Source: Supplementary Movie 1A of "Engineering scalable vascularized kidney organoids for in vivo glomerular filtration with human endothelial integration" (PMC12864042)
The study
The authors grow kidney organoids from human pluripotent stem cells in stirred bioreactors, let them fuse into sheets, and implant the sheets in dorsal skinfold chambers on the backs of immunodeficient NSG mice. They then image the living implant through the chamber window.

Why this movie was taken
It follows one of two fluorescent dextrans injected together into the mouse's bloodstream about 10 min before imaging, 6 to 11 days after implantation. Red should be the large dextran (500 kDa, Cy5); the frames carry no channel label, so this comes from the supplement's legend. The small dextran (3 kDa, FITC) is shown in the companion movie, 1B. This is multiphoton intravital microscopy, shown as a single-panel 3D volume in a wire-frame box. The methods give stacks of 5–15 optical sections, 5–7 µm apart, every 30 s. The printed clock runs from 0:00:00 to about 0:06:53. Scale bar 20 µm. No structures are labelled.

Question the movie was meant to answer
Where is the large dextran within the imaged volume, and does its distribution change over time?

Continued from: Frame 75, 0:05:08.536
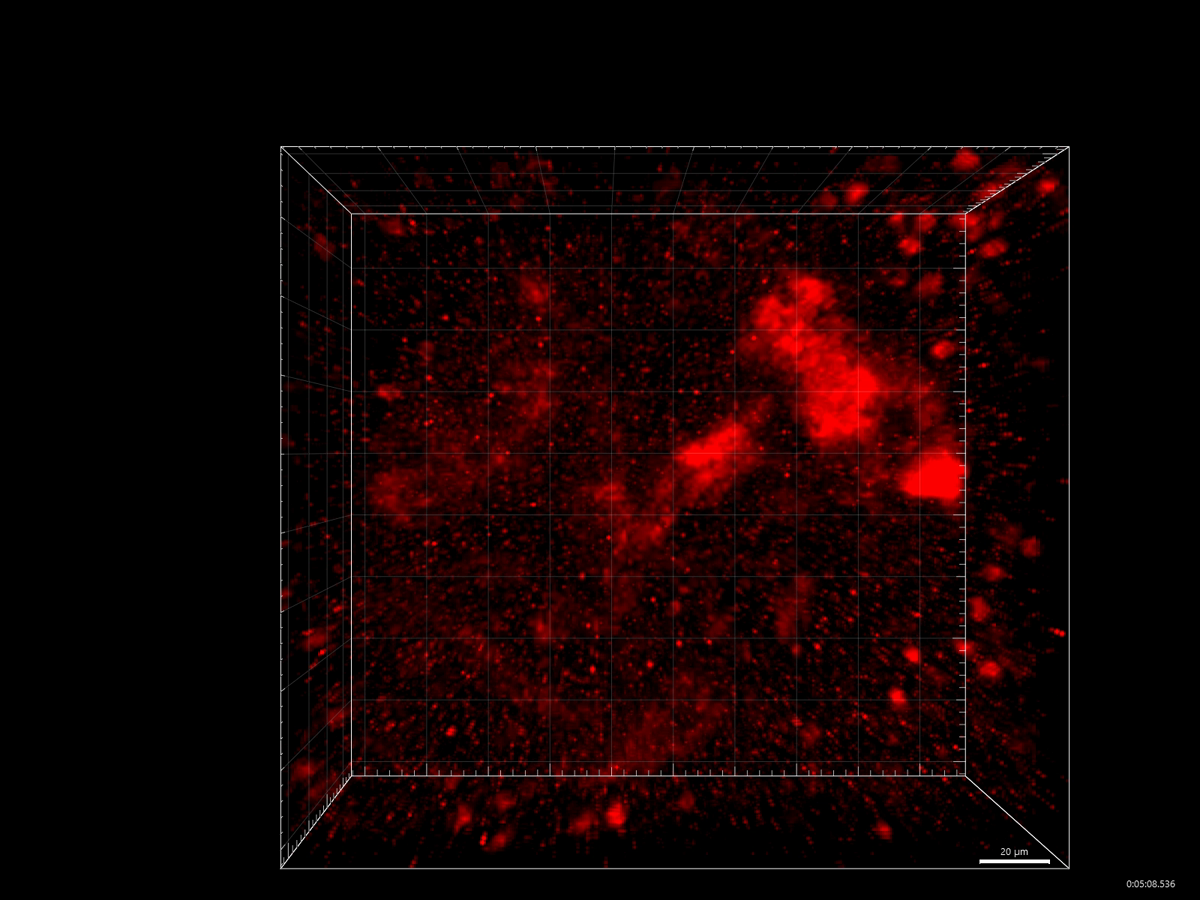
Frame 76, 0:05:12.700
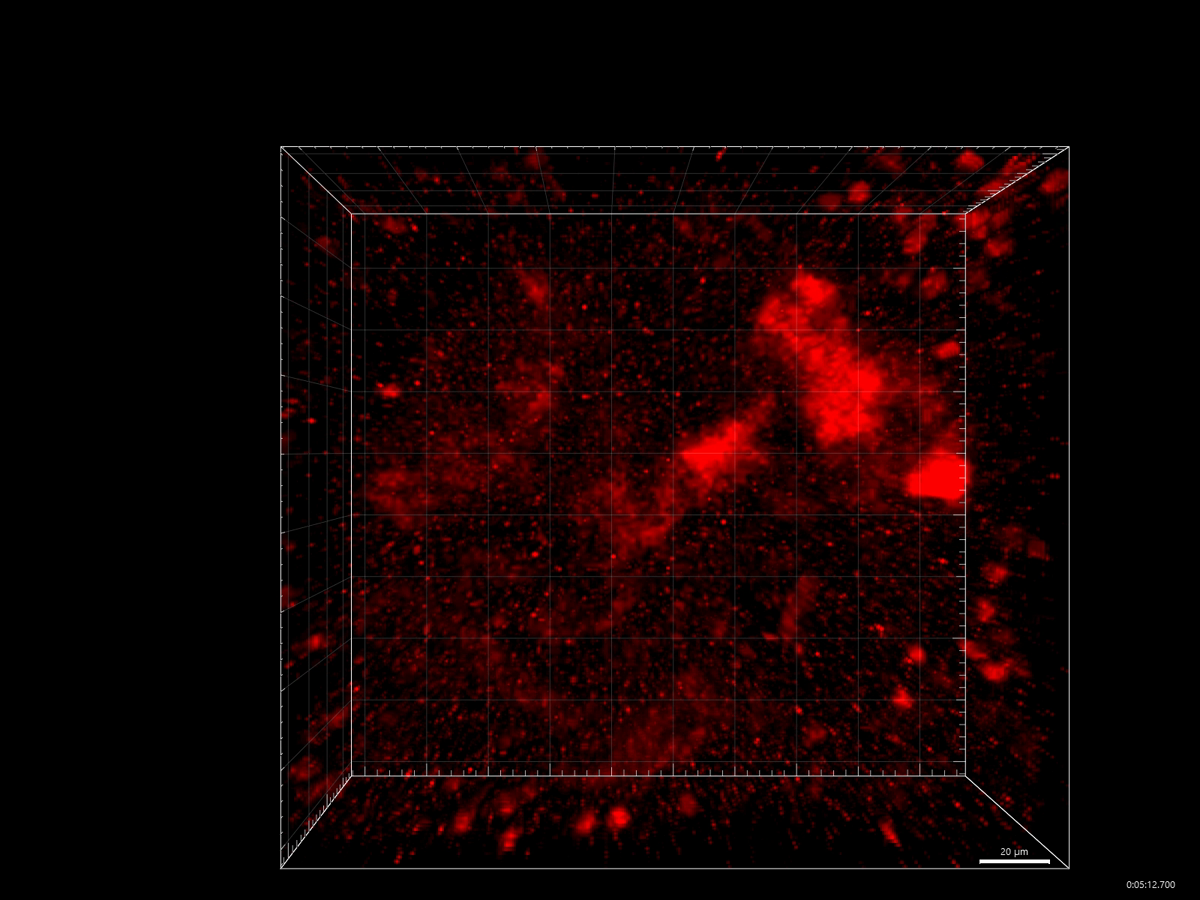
The large dextran stays in the same three bodies in a tenth scan, probably about 30 seconds after the ninth. The elongated body's upper lobe keeps thinning, and its outer margin draws in by about another 4 µm. The terminal knob, in contrast, becomes slightly more solid, and the cleft beside it looks clearer, now in two successive scans. That favours a lasting gap, perhaps tissue between neighbouring vessel segments, over a passing cluster of red cells, though a shared focal depth could also keep it in view. The lower lobe changes little, so the loss stays local. Packed red cells could exclude plasma from that segment, or the lobe could be leaving the imaged depth.

The body beside the trail fills its solid core slightly, so it shows no progressive loss of tracer. The far body stays solid as it drifts further. Neither the trail nor the wider background brightens clearly. Retention still fits, but flow remains unproven.

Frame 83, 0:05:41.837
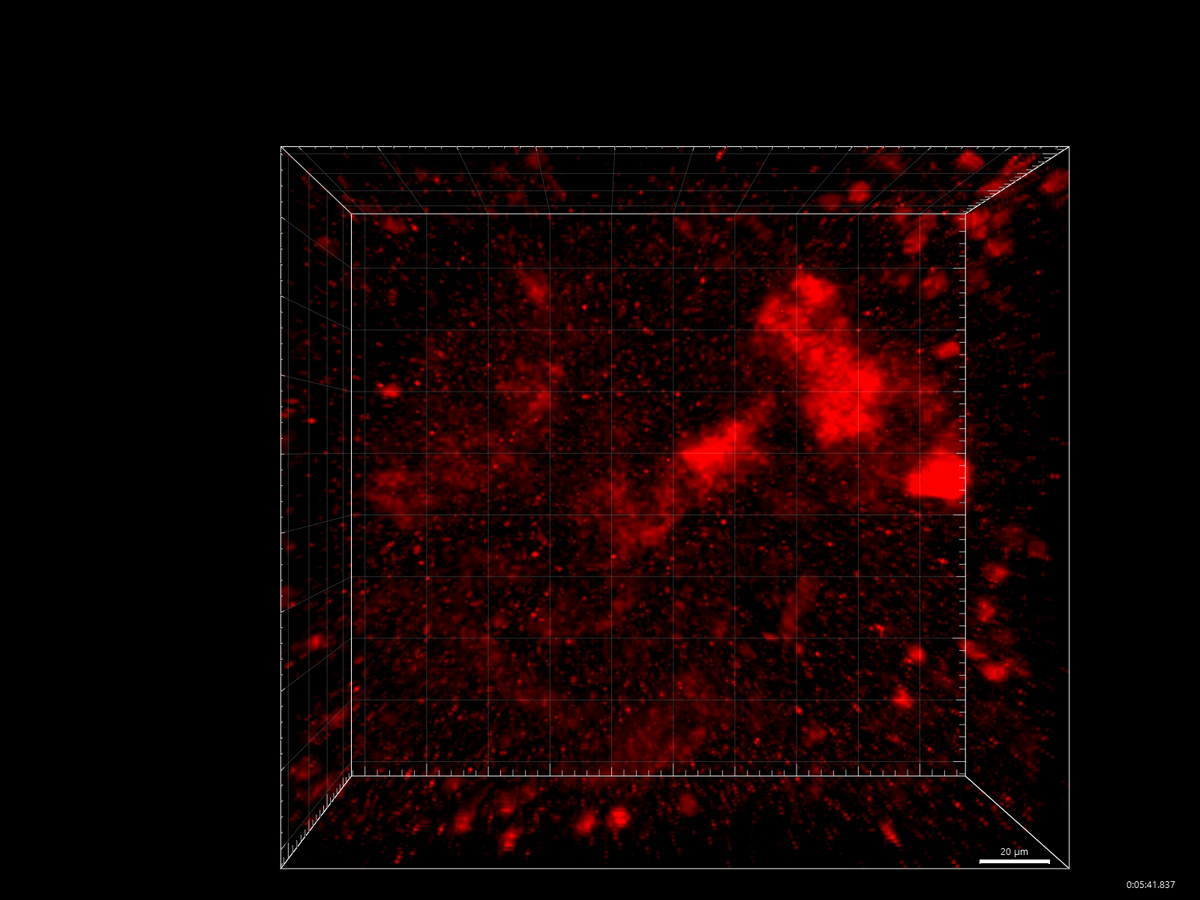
The large dextran shows no visible change over these 29 seconds, because the tissue has not been sampled again. The three bodies, the trail, the rounded spots and the fine specks match the previous frame, so the tenth scan is evidently still on display. The open cleft beside the terminal knob and the upper lobe's latest thinning gain no support from persisting here, and the unchanged background adds nothing on retention.

The held scan does show a faint, slender streak apart from the main bodies, roughly 20–25 µm long and 6–7 µm wide. A fainter, less distinct form of it was already in the same place in the first scan, so it is probably a real structure. Its width is close to capillary calibre, so it may be a short vessel segment crossing the volume, dim because it is deep or carries little plasma. A thin cell that has taken up tracer could look the same. This channel alone cannot show size-selective filtration, which would need the small dextran to pass where the large one is held back.

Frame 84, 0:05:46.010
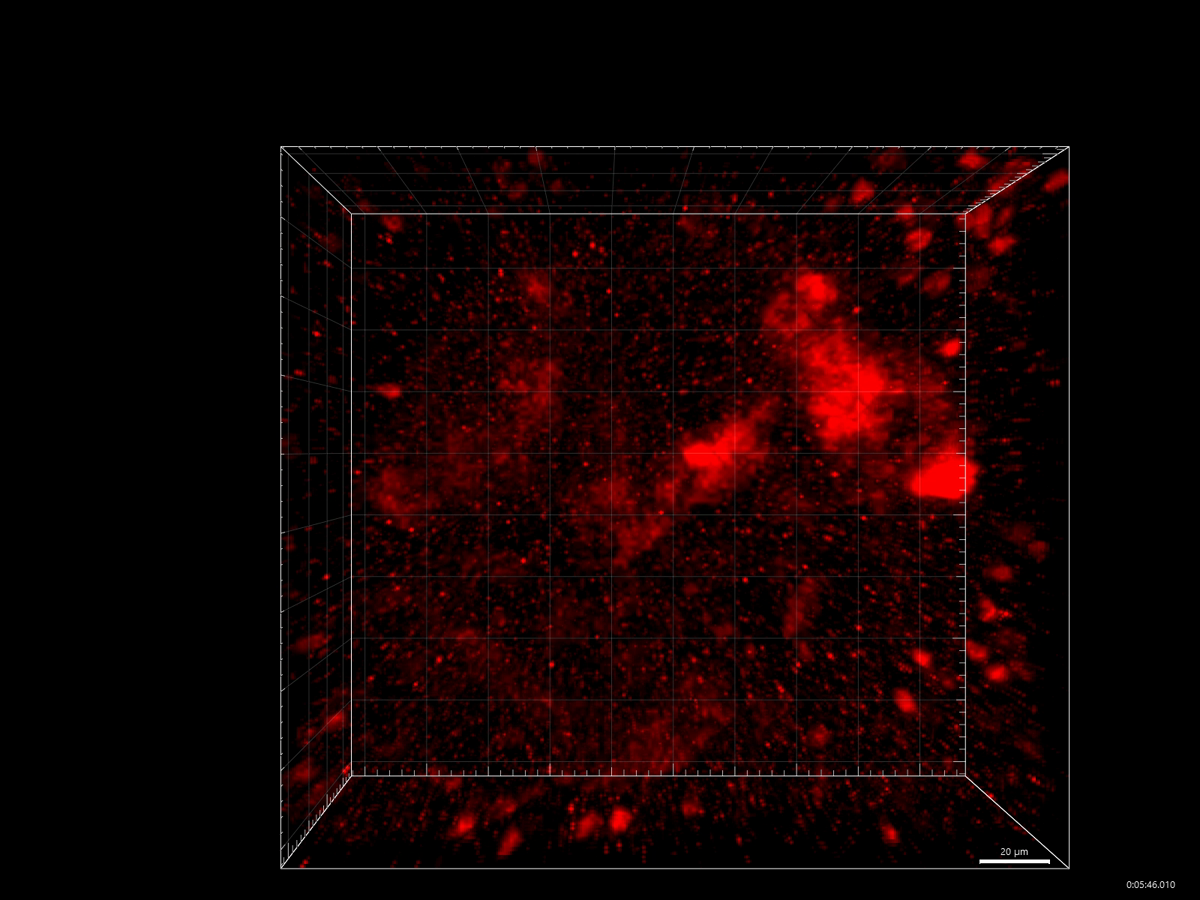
The large dextran stays in the same three bodies in an eleventh scan, while the elongated body's upper lobe and the neck below it thin to a granular signal and the terminal knob and lower lobe keep solid cores. Red cells displacing plasma could explain so local a loss. Depth shift is at least as likely, since several rounded spots nearby brighten as they drift about 1 µm with the far body, and in the companion movie the small-tracer channel has begun to dim at the same upper lobe. A loss shared by both tracers is not selective clearance of the large one.

The slender streak persists in this independent scan, though softer, so it is probably a real structure, either a narrow vessel segment or a tracer-laden cell. The compact body keeps its core, with a softer margin toward the elongated body. The trail fades further and the wider background does not brighten, so retention still fits without proving flow.

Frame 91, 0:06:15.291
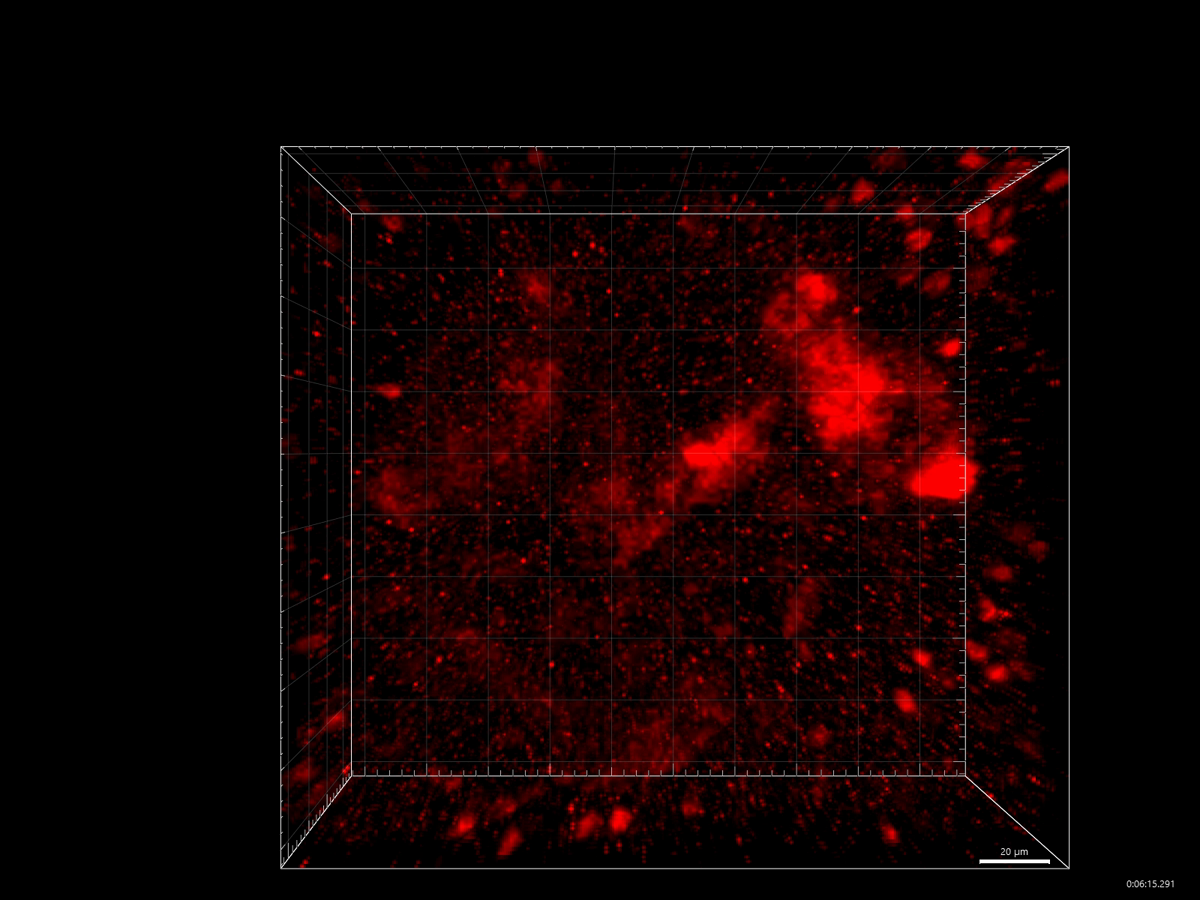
The large dextran shows no visible change over these 29 seconds, because the tissue has not been sampled again. The three bodies, the trail, the slender streak and the fine specks all match the previous frame, so the eleventh scan is evidently still on display. The thinning of the upper lobe therefore gains no support from persisting here, and the unchanged background adds nothing on retention or flow.

The rounded spots do offer a clue to where else the tracer lies. Many project outside the box's rear face, so they must sit toward its near side, apart from any deep structures. In the companion movie, most of these roughly 5–6 µm spots coincide with larger rounded cells that are bright in the small-tracer channel, so they are more likely large dextran in or on cells than capillaries seen end-on. Only a minority of those cells carry a clear spot, which argues against simple spill of signal between channels, although saturation limits that test. The cells' identity is unknown, and a macrophage marker would be needed to call this uptake by phagocytes.

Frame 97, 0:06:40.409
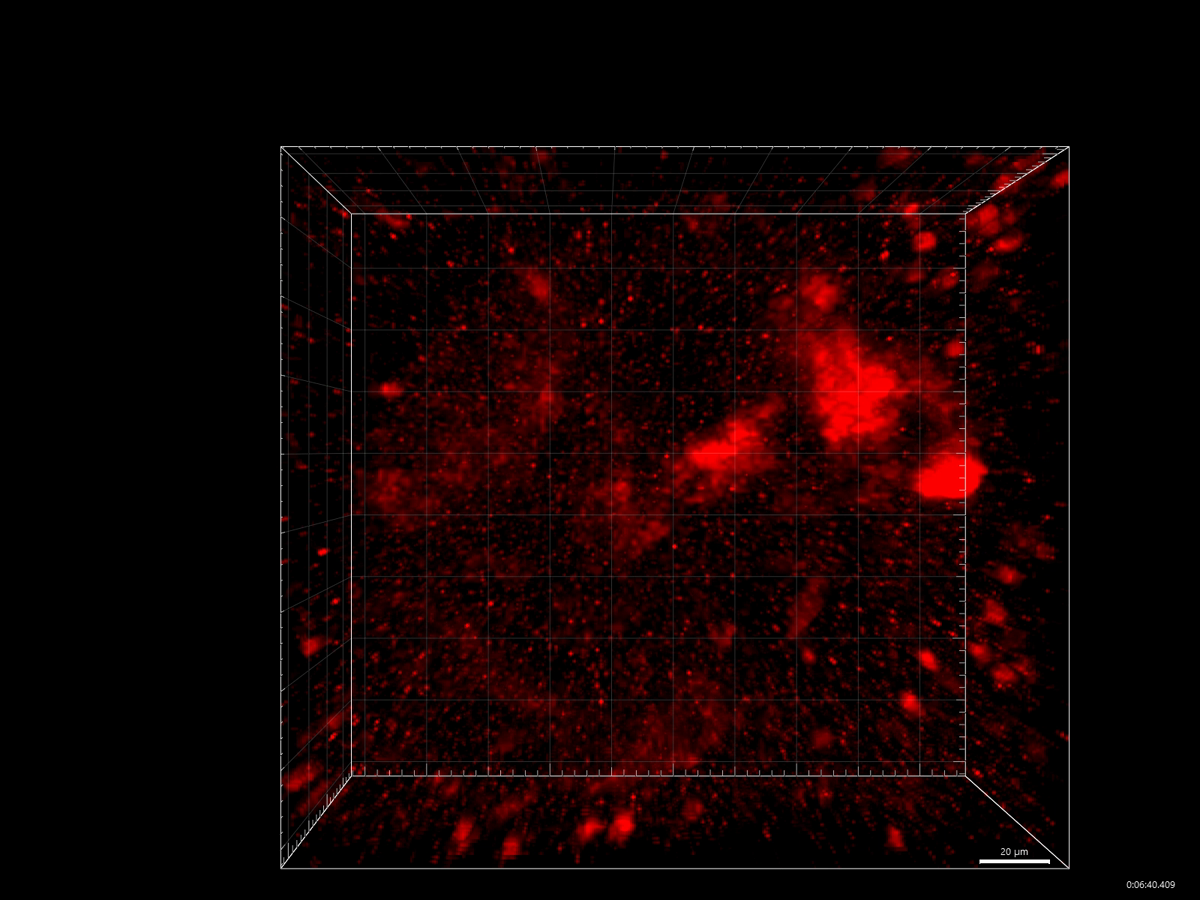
The large dextran stays in the same three bodies in a twelfth scan, but the elongated body's upper end loses much of its signal. The terminal knob, solid in the eleventh scan, turns faint and granular, and the upper lobe dims further while the lower lobe fills into a broader solid core. Uniform bleaching or washout would not spare its neighbour. Packed red cells or slowed flow could exclude plasma there, but movement out of depth looks more likely: a spot beyond the knob also fades, the small-tracer channel of the companion movie dims at the upper lobe too, and the far side shifts by nearly 2 µm while the opposite side barely moves.

The compact body's core lengthens toward the elongated body without joining it. The curved strand toward the far body is clearer again, reviving a possible vessel link. The slender streak also persists, supporting a real structure. Neither trail nor background brightens, so retention still fits, with flow unproven.

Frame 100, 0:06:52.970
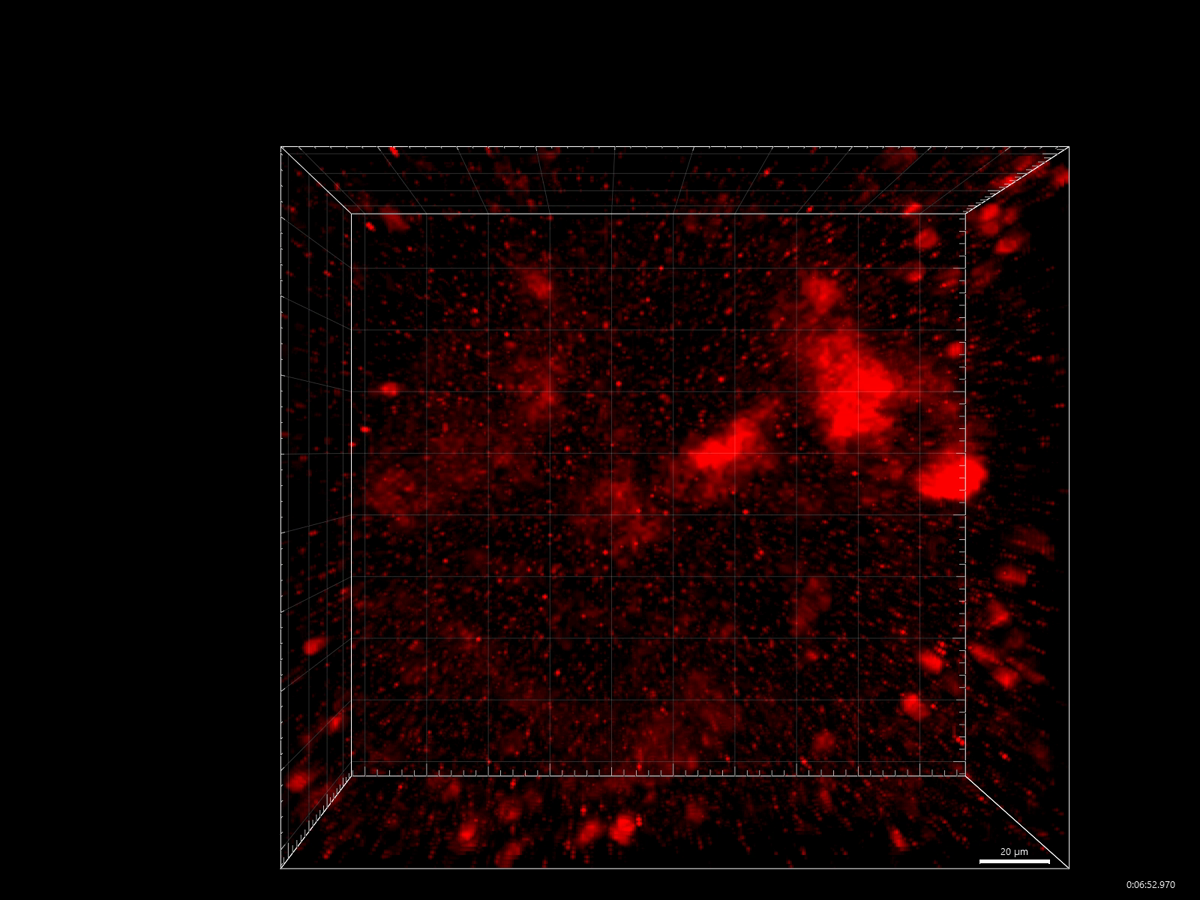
The large dextran ends the movie in the same three bodies, in a thirteenth scan. The elongated body's upper lobe and terminal knob stay dim and granular, while the solid core of the lower lobe contracts on the side facing them. The upper lobe's loss has built up through most of the movie, with no lasting recovery, and drift out of the optical sections explains it as well as packed red cells or slowed flow. The far body keeps its core but its lower margin softens slightly, and the curved strand is less distinct, so a vessel link remains doubtful. The slender streak persists, broader and softer.

Across nearly seven minutes, the trail has faded to about half its starting brightness, and the background between the bodies shows no sustained rise, while rounded spots toward the near side have brightened as they moved outward. That suggests no large net leakage and fits retention in blood-filled spaces, with much of the change due to tissue moving in depth. Stagnant pools or cellular uptake remain possible, and leakage before imaging began would be missed. This movie alone demonstrates neither flow nor filtration.

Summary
The organoid implant receives large dextran through the mouse's circulation. In zebrafish larvae with an intact glomerular filter, 500 kDa dextran stays in the vessels (PMC4854397), but this movie identifies no vessel wall or podocyte. At 0:00 the tracer has already gathered in an elongated body about 50 µm long, two compact bodies and a fainter trail. These are probably blood-filled spaces, though pools or uptake by cells could look similar.

The same three bodies persist through thirteen scans, about 30 seconds apart. The elongated body's upper lobe thins through most of the movie: about half of it is solid at 0:00, roughly a third at 2:17 and almost none by 5:12, and it is dim at 6:53. The small knob at its tip stays bright until the eleventh scan (5:46), then fades too. The lower lobe keeps a solid core. The trail fades to about half its starting brightness, and rounded spots become steadily more conspicuous.

Across the whole movie, spots move outward on several sides, on top of a shift of about 12 µm by the far body. This fits tissue moving toward the near side in perspective, so depth drift may explain much of the apparent change.

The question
The movie answers this partly. The large dextran is concentrated in three bodies, with weaker signal in the trail, a slender streak and many rounded spots (0:00, 2:17). Its broad arrangement lasts to 6:53, but its distribution does change: the upper lobe and trail dim, and spots become more conspicuous (compare 0:00, 3:53 and 6:53).

No halo spreads and the background between the bodies shows no sustained rise, which fits retention without large net leakage. However, display saturation, noise and depth drift could hide modest changes, and leakage before imaging would be missed. In the companion movie the small-tracer channel covers far more of the tissue than the three bodies, which would suit size selection, but without vessel or podocyte markers neither movie shows that the bodies are vessels. This movie demonstrates neither flow nor filtration.

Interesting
First, rounded spots about 5–6 µm wide are faint at 0:00 and many brighten over the movie. In the companion movie most coincide with rounded cells bright in the small-tracer channel, so I favour dextran in or on cells over capillaries seen end-on. I am confident that they are real, but only weakly confident that uptake is under way, because they move outward as they brighten and the near-side tissue brightens in both channels, as a depth change would produce. Macrophage and endothelial labels, with deeper stacks, could decide.

Second, the elongated body's upper end dims while its lower lobe stays solid. Packed red cells or slowed flow might exclude plasma from one segment. The loss is clear, but the small-tracer channel also dims at the upper lobe late in the movie, so I favour drift out of the optical sections. Labelled red cells, fast line scans and drift-corrected stacks would test this.

Third, the trail fades between 0:00 and 6:53, the opposite of a growing leak, and the small-tracer channel fades there as well. Leaving the imaged depth fits both, though draining, clearing or bleaching could contribute. I am sure that it fades but not why. Measuring unsaturated intensity after drift correction, alongside a vessel marker, would help.

